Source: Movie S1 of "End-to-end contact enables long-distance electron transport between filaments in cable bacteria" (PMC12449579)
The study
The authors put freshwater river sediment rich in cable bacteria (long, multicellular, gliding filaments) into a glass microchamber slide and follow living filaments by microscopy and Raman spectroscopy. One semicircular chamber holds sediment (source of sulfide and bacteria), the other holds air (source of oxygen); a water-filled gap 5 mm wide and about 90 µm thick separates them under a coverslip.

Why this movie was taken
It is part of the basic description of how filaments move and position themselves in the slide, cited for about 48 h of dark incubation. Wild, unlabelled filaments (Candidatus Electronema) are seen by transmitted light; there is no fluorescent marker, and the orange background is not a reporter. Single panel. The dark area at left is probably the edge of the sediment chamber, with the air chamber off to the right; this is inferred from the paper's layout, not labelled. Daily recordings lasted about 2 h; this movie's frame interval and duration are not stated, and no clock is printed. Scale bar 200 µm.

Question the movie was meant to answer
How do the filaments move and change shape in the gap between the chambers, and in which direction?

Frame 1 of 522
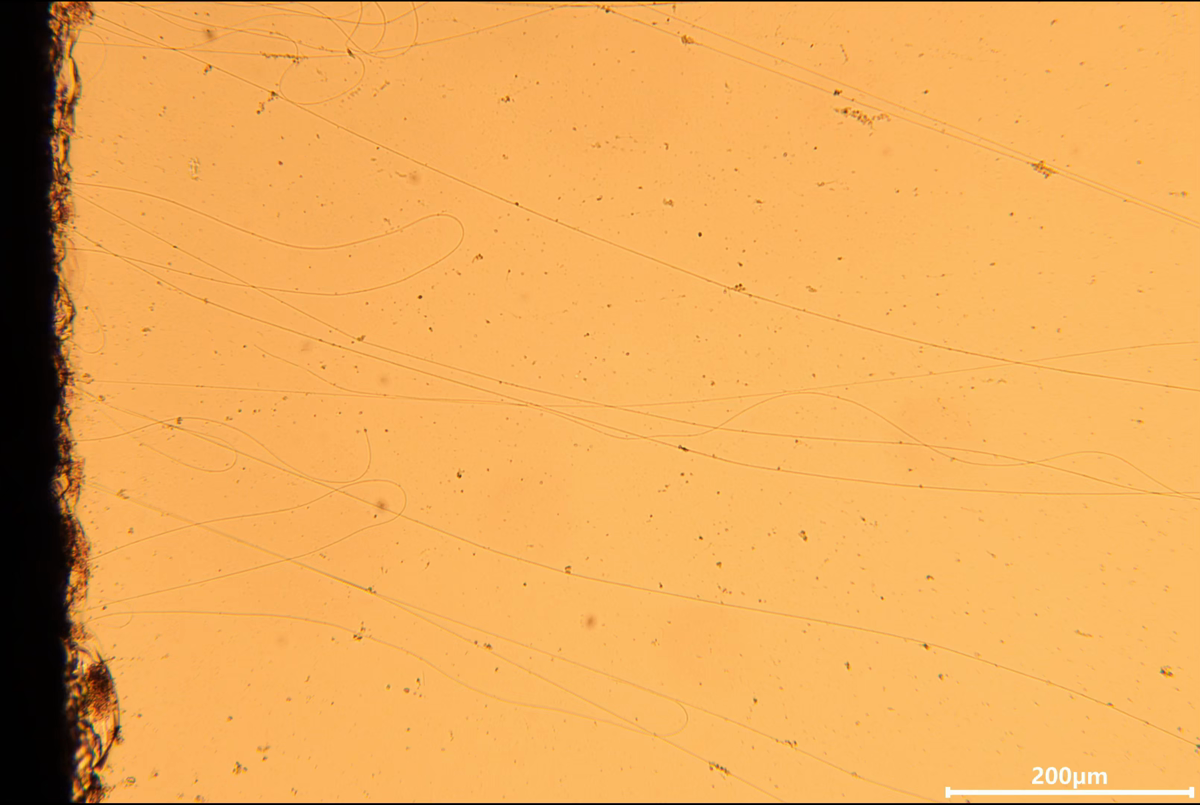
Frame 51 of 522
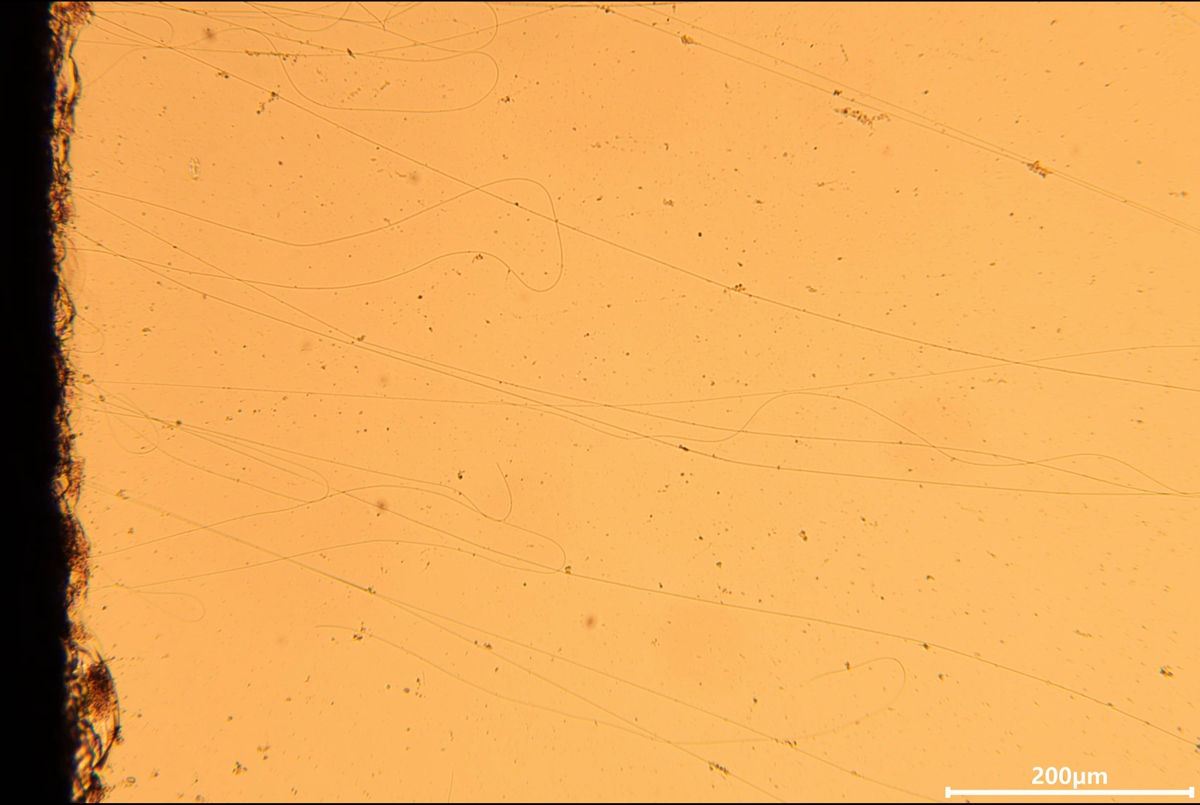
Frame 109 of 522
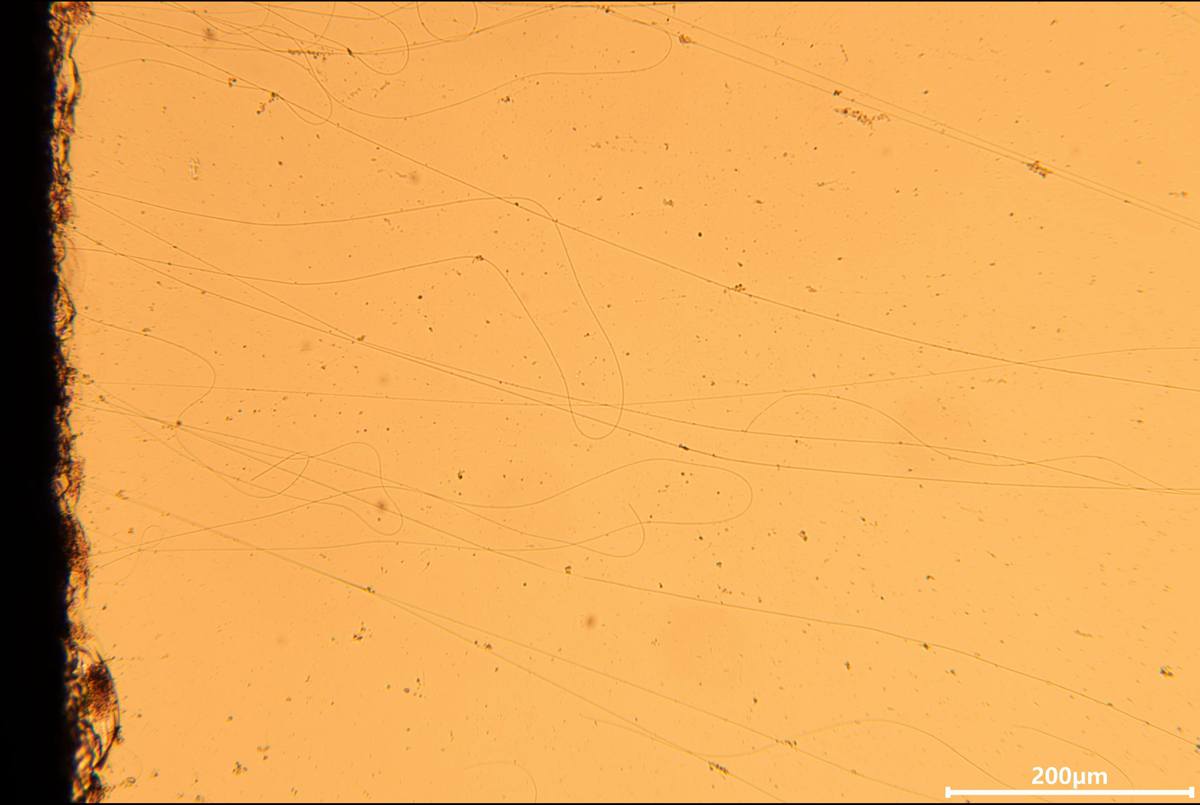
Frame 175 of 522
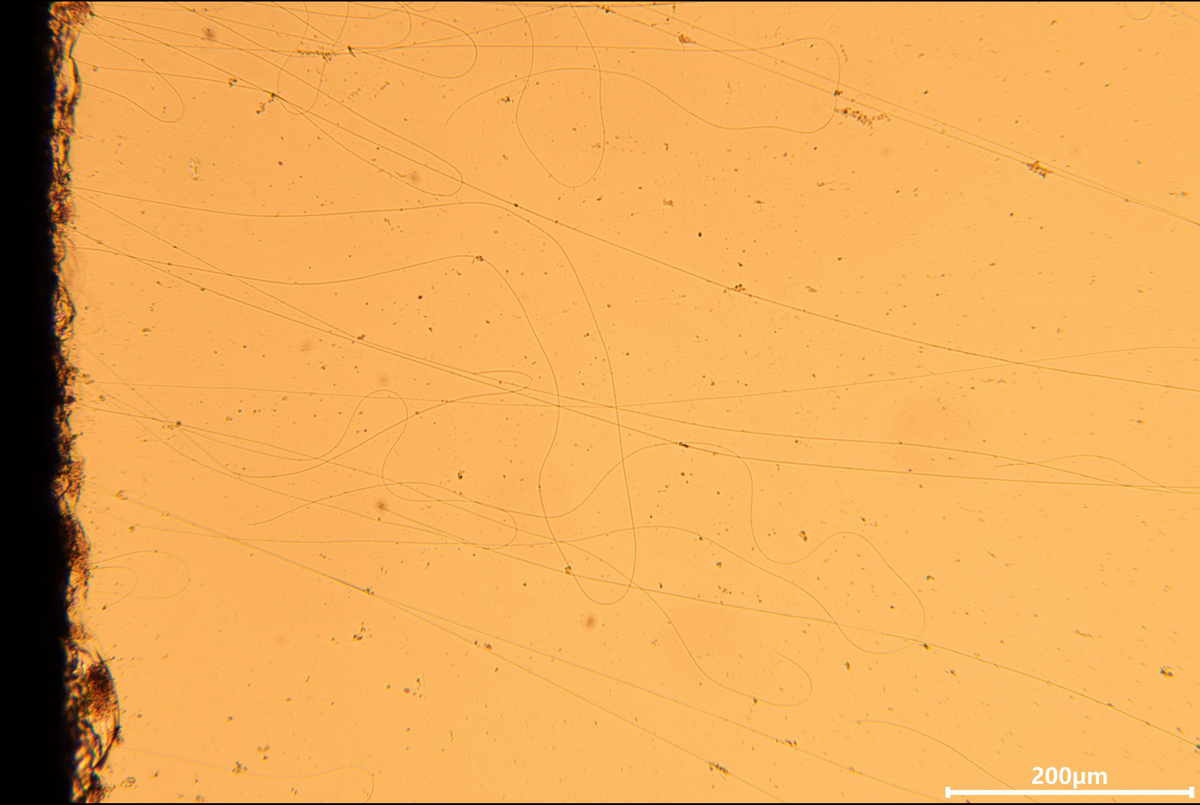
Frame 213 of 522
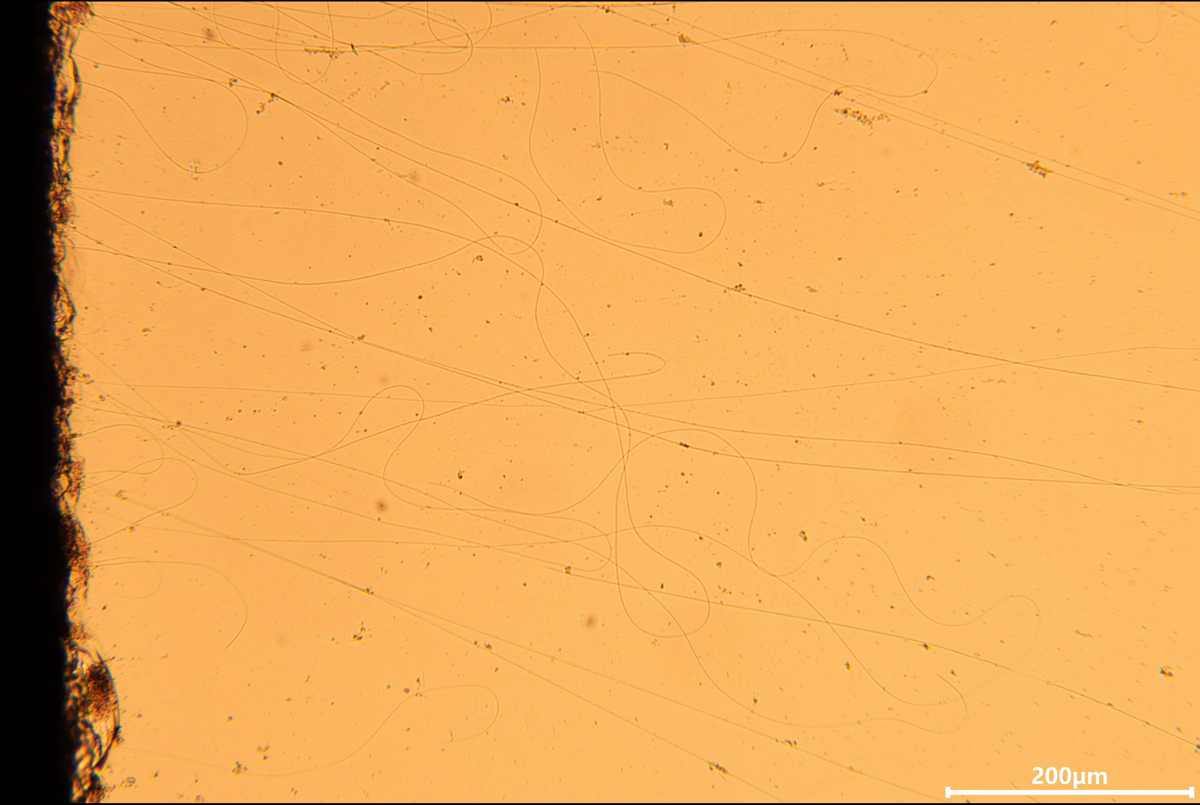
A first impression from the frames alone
Outward gliding persists almost without reversals. Seen: tracked ends and bends keep moving away from the sediment in nearly every sampled interval; one near-edge loop is drawn back (frames 51-175), and some bends only stall or turn sideways. Established: earlier gliding work on cable bacteria reported frequent reversals, on a scale of minutes. If this recording lasted anything like the stated 2 h, many reversals would be expected. Inference: here reversals may be suppressed, for example while filaments climb a gradient, or short reversals may be hidden between sampled frames.

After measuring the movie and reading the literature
Fast-moving cable bacteria ends rarely turn back
In one movie of cable bacteria leaving sediment, 92 of 96 fast-moving end tracks went away from the sediment, with one turn-back in about 6.6 mm of tracked movement; slower ends did turn at times, and why the fast ones persist was not tested.

The cause of the persistence could not be tested. No movie varies oxygen, swaps the chambers or compares slide ages, and the frame interval is unknown. What follows is what one movie shows.

Long cable bacteria were filmed leaving river sediment into a thin water gap. Particles stay in place within 0.3 px, so flow and stage motion do not carry the filaments. The 522 frames hold about 190 distinct pictures, and tracking used only these. All 39 end tracks with clear net movement went away from the sediment. A second tracker with no directional assumption gave 96 fast track pieces covering 6.6 mm: 92 outward, one inward, three mostly sideways, and one turn. The pieces are not separate filaments. Played backwards, the movie gave 95 of 100 inward and three turns, so a few turns is the noise level. Inserted reversals of six or more images gave 93-189 turns; reversals every four images were missed. Of 31 bend tracks, 27 advanced.

Other measurements went against a blanket claim. Slow ends turned nine times (over 8 um) in 1.6 mm, and six of 32 did not move outward. Choosing fast ends favours persistence. Two of 31 bend tracks retreated and two were mixed; one near-edge loop was truly withdrawn by about 55 um over frames 189-239. Of bend steps, 14% went backwards.

Run length can be compared without a clock. From memory, Bjerg et al. 2016 gives about 80 um between reversals, which predicts about 80 turns in this path; one was seen. That paper could not be opened, so this is a lead only.

Climbing an oxygen gradient, as the first reader suggested, is weakly placed: at about 24 h neither oxygen nor sulfide was detectable between the sediment edge and a veil 4 mm away, and this field covers the first 0.9 mm. A cue below detection remains possible. Entry bias explains part of the outward sign, because filaments near the source have just come out of it. It explains less well why trailing ends already free keep going.

The pattern repeats in none of the three other movies. Ends in Movie S3 turn back; S2 and S4 gave too few moving ends to judge. They are not matched controls.

The source paper already says half loops are pushed toward the air chamber. What is left as new is the count of turns per distance for fast-moving ends. I rate it a new case of known directed gliding. The deciding test is reversals per millimetre at a known interval, on young and old slides, with air or nitrogen in the far chamber.

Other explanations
1) Geometry and entry bias: what is seen beside a source has just come out, and filaments still partly buried are pushed by the buried length. Explains the outward sign, less so the lack of turns of ends already free (e.g. a trailing end, frames 20-138, 394 um). Contributes: 0.5.
2) Selection by speed: ends that pause or reverse fall into the slow class, which did show turns. Pooled, the first tracker still gives only 9 turns over 10 px in 6.8 mm. Contributes: 0.3; explains all: 0.1.
3) Short reversals hidden by sampling: runs below ~25-50 um or few images; the 4/2 pattern was missed. From memory, published reversals came every 155+/-108 s at 0.5+/-0.3 um/s, about 80 um or 10 images here, which would be visible (~80 expected, 1 seen). The paper was not opened, and 80 um is a product of means. Explains all: 0.15.
4) Recording too short: the interval is unknown, but run length in um does not depend on it. At ~8 um/image, 0.5 um/s would mean ~16 s/image, ~51 min in total (inference): 0.1.
5) Tracker break at reversals: would leave -x fast pieces; 1 of 96 seen, and the controls pass: 0.05.
6) Flow or drift: excluded.
Blind spot: long straight filaments without a visible end could reverse unseen.

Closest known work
Nearest opened: PMC12449579 (source, opened in passages). Same: outward-pushed half loops in this movie, back-and-forth in Movies S3/S4. New here: counts of direction and turns per mm.
PMC11337825 (opened in passages): cable bacteria move toward a poised electrode and retract when it is switched off; directed movement, no reversal statistics in those passages.
PMC10036481 and PMC9998039 (opened in passages): cable bacteria in sediment enrichments; the first shows filaments stretched from sediment to the oxic-anoxic interface; no reversal data in those passages.
PMC12286601 (abstract only): reversals in gliding filamentous cyanobacteria; same kind of measure, other organism.
Not opened: Bjerg et al. 2016, Motility of electric cable bacteria (the guessed id was not in the open collection). From memory only: gliding with reversals about every 155 s, movement in loops, response to gradients. It is probably the truly closest paper, so the contrast with it is a lead, not a test.

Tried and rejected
Stage drift and bulk flow. Repeated frames: removed by using ~189 distinct images. Recovering real time: no clock, and S2-S4 repeat frames differently, so no timing was transferred. Claim that all ends persist: rejected, since slow ends turn. Automated tracking in S2 and S4: too few moving ends. Searches for an open paper quantifying cable bacteria reversals: none found. Not run for want of calls: hand-checking the slow turning ends, and merging track pieces into filaments.

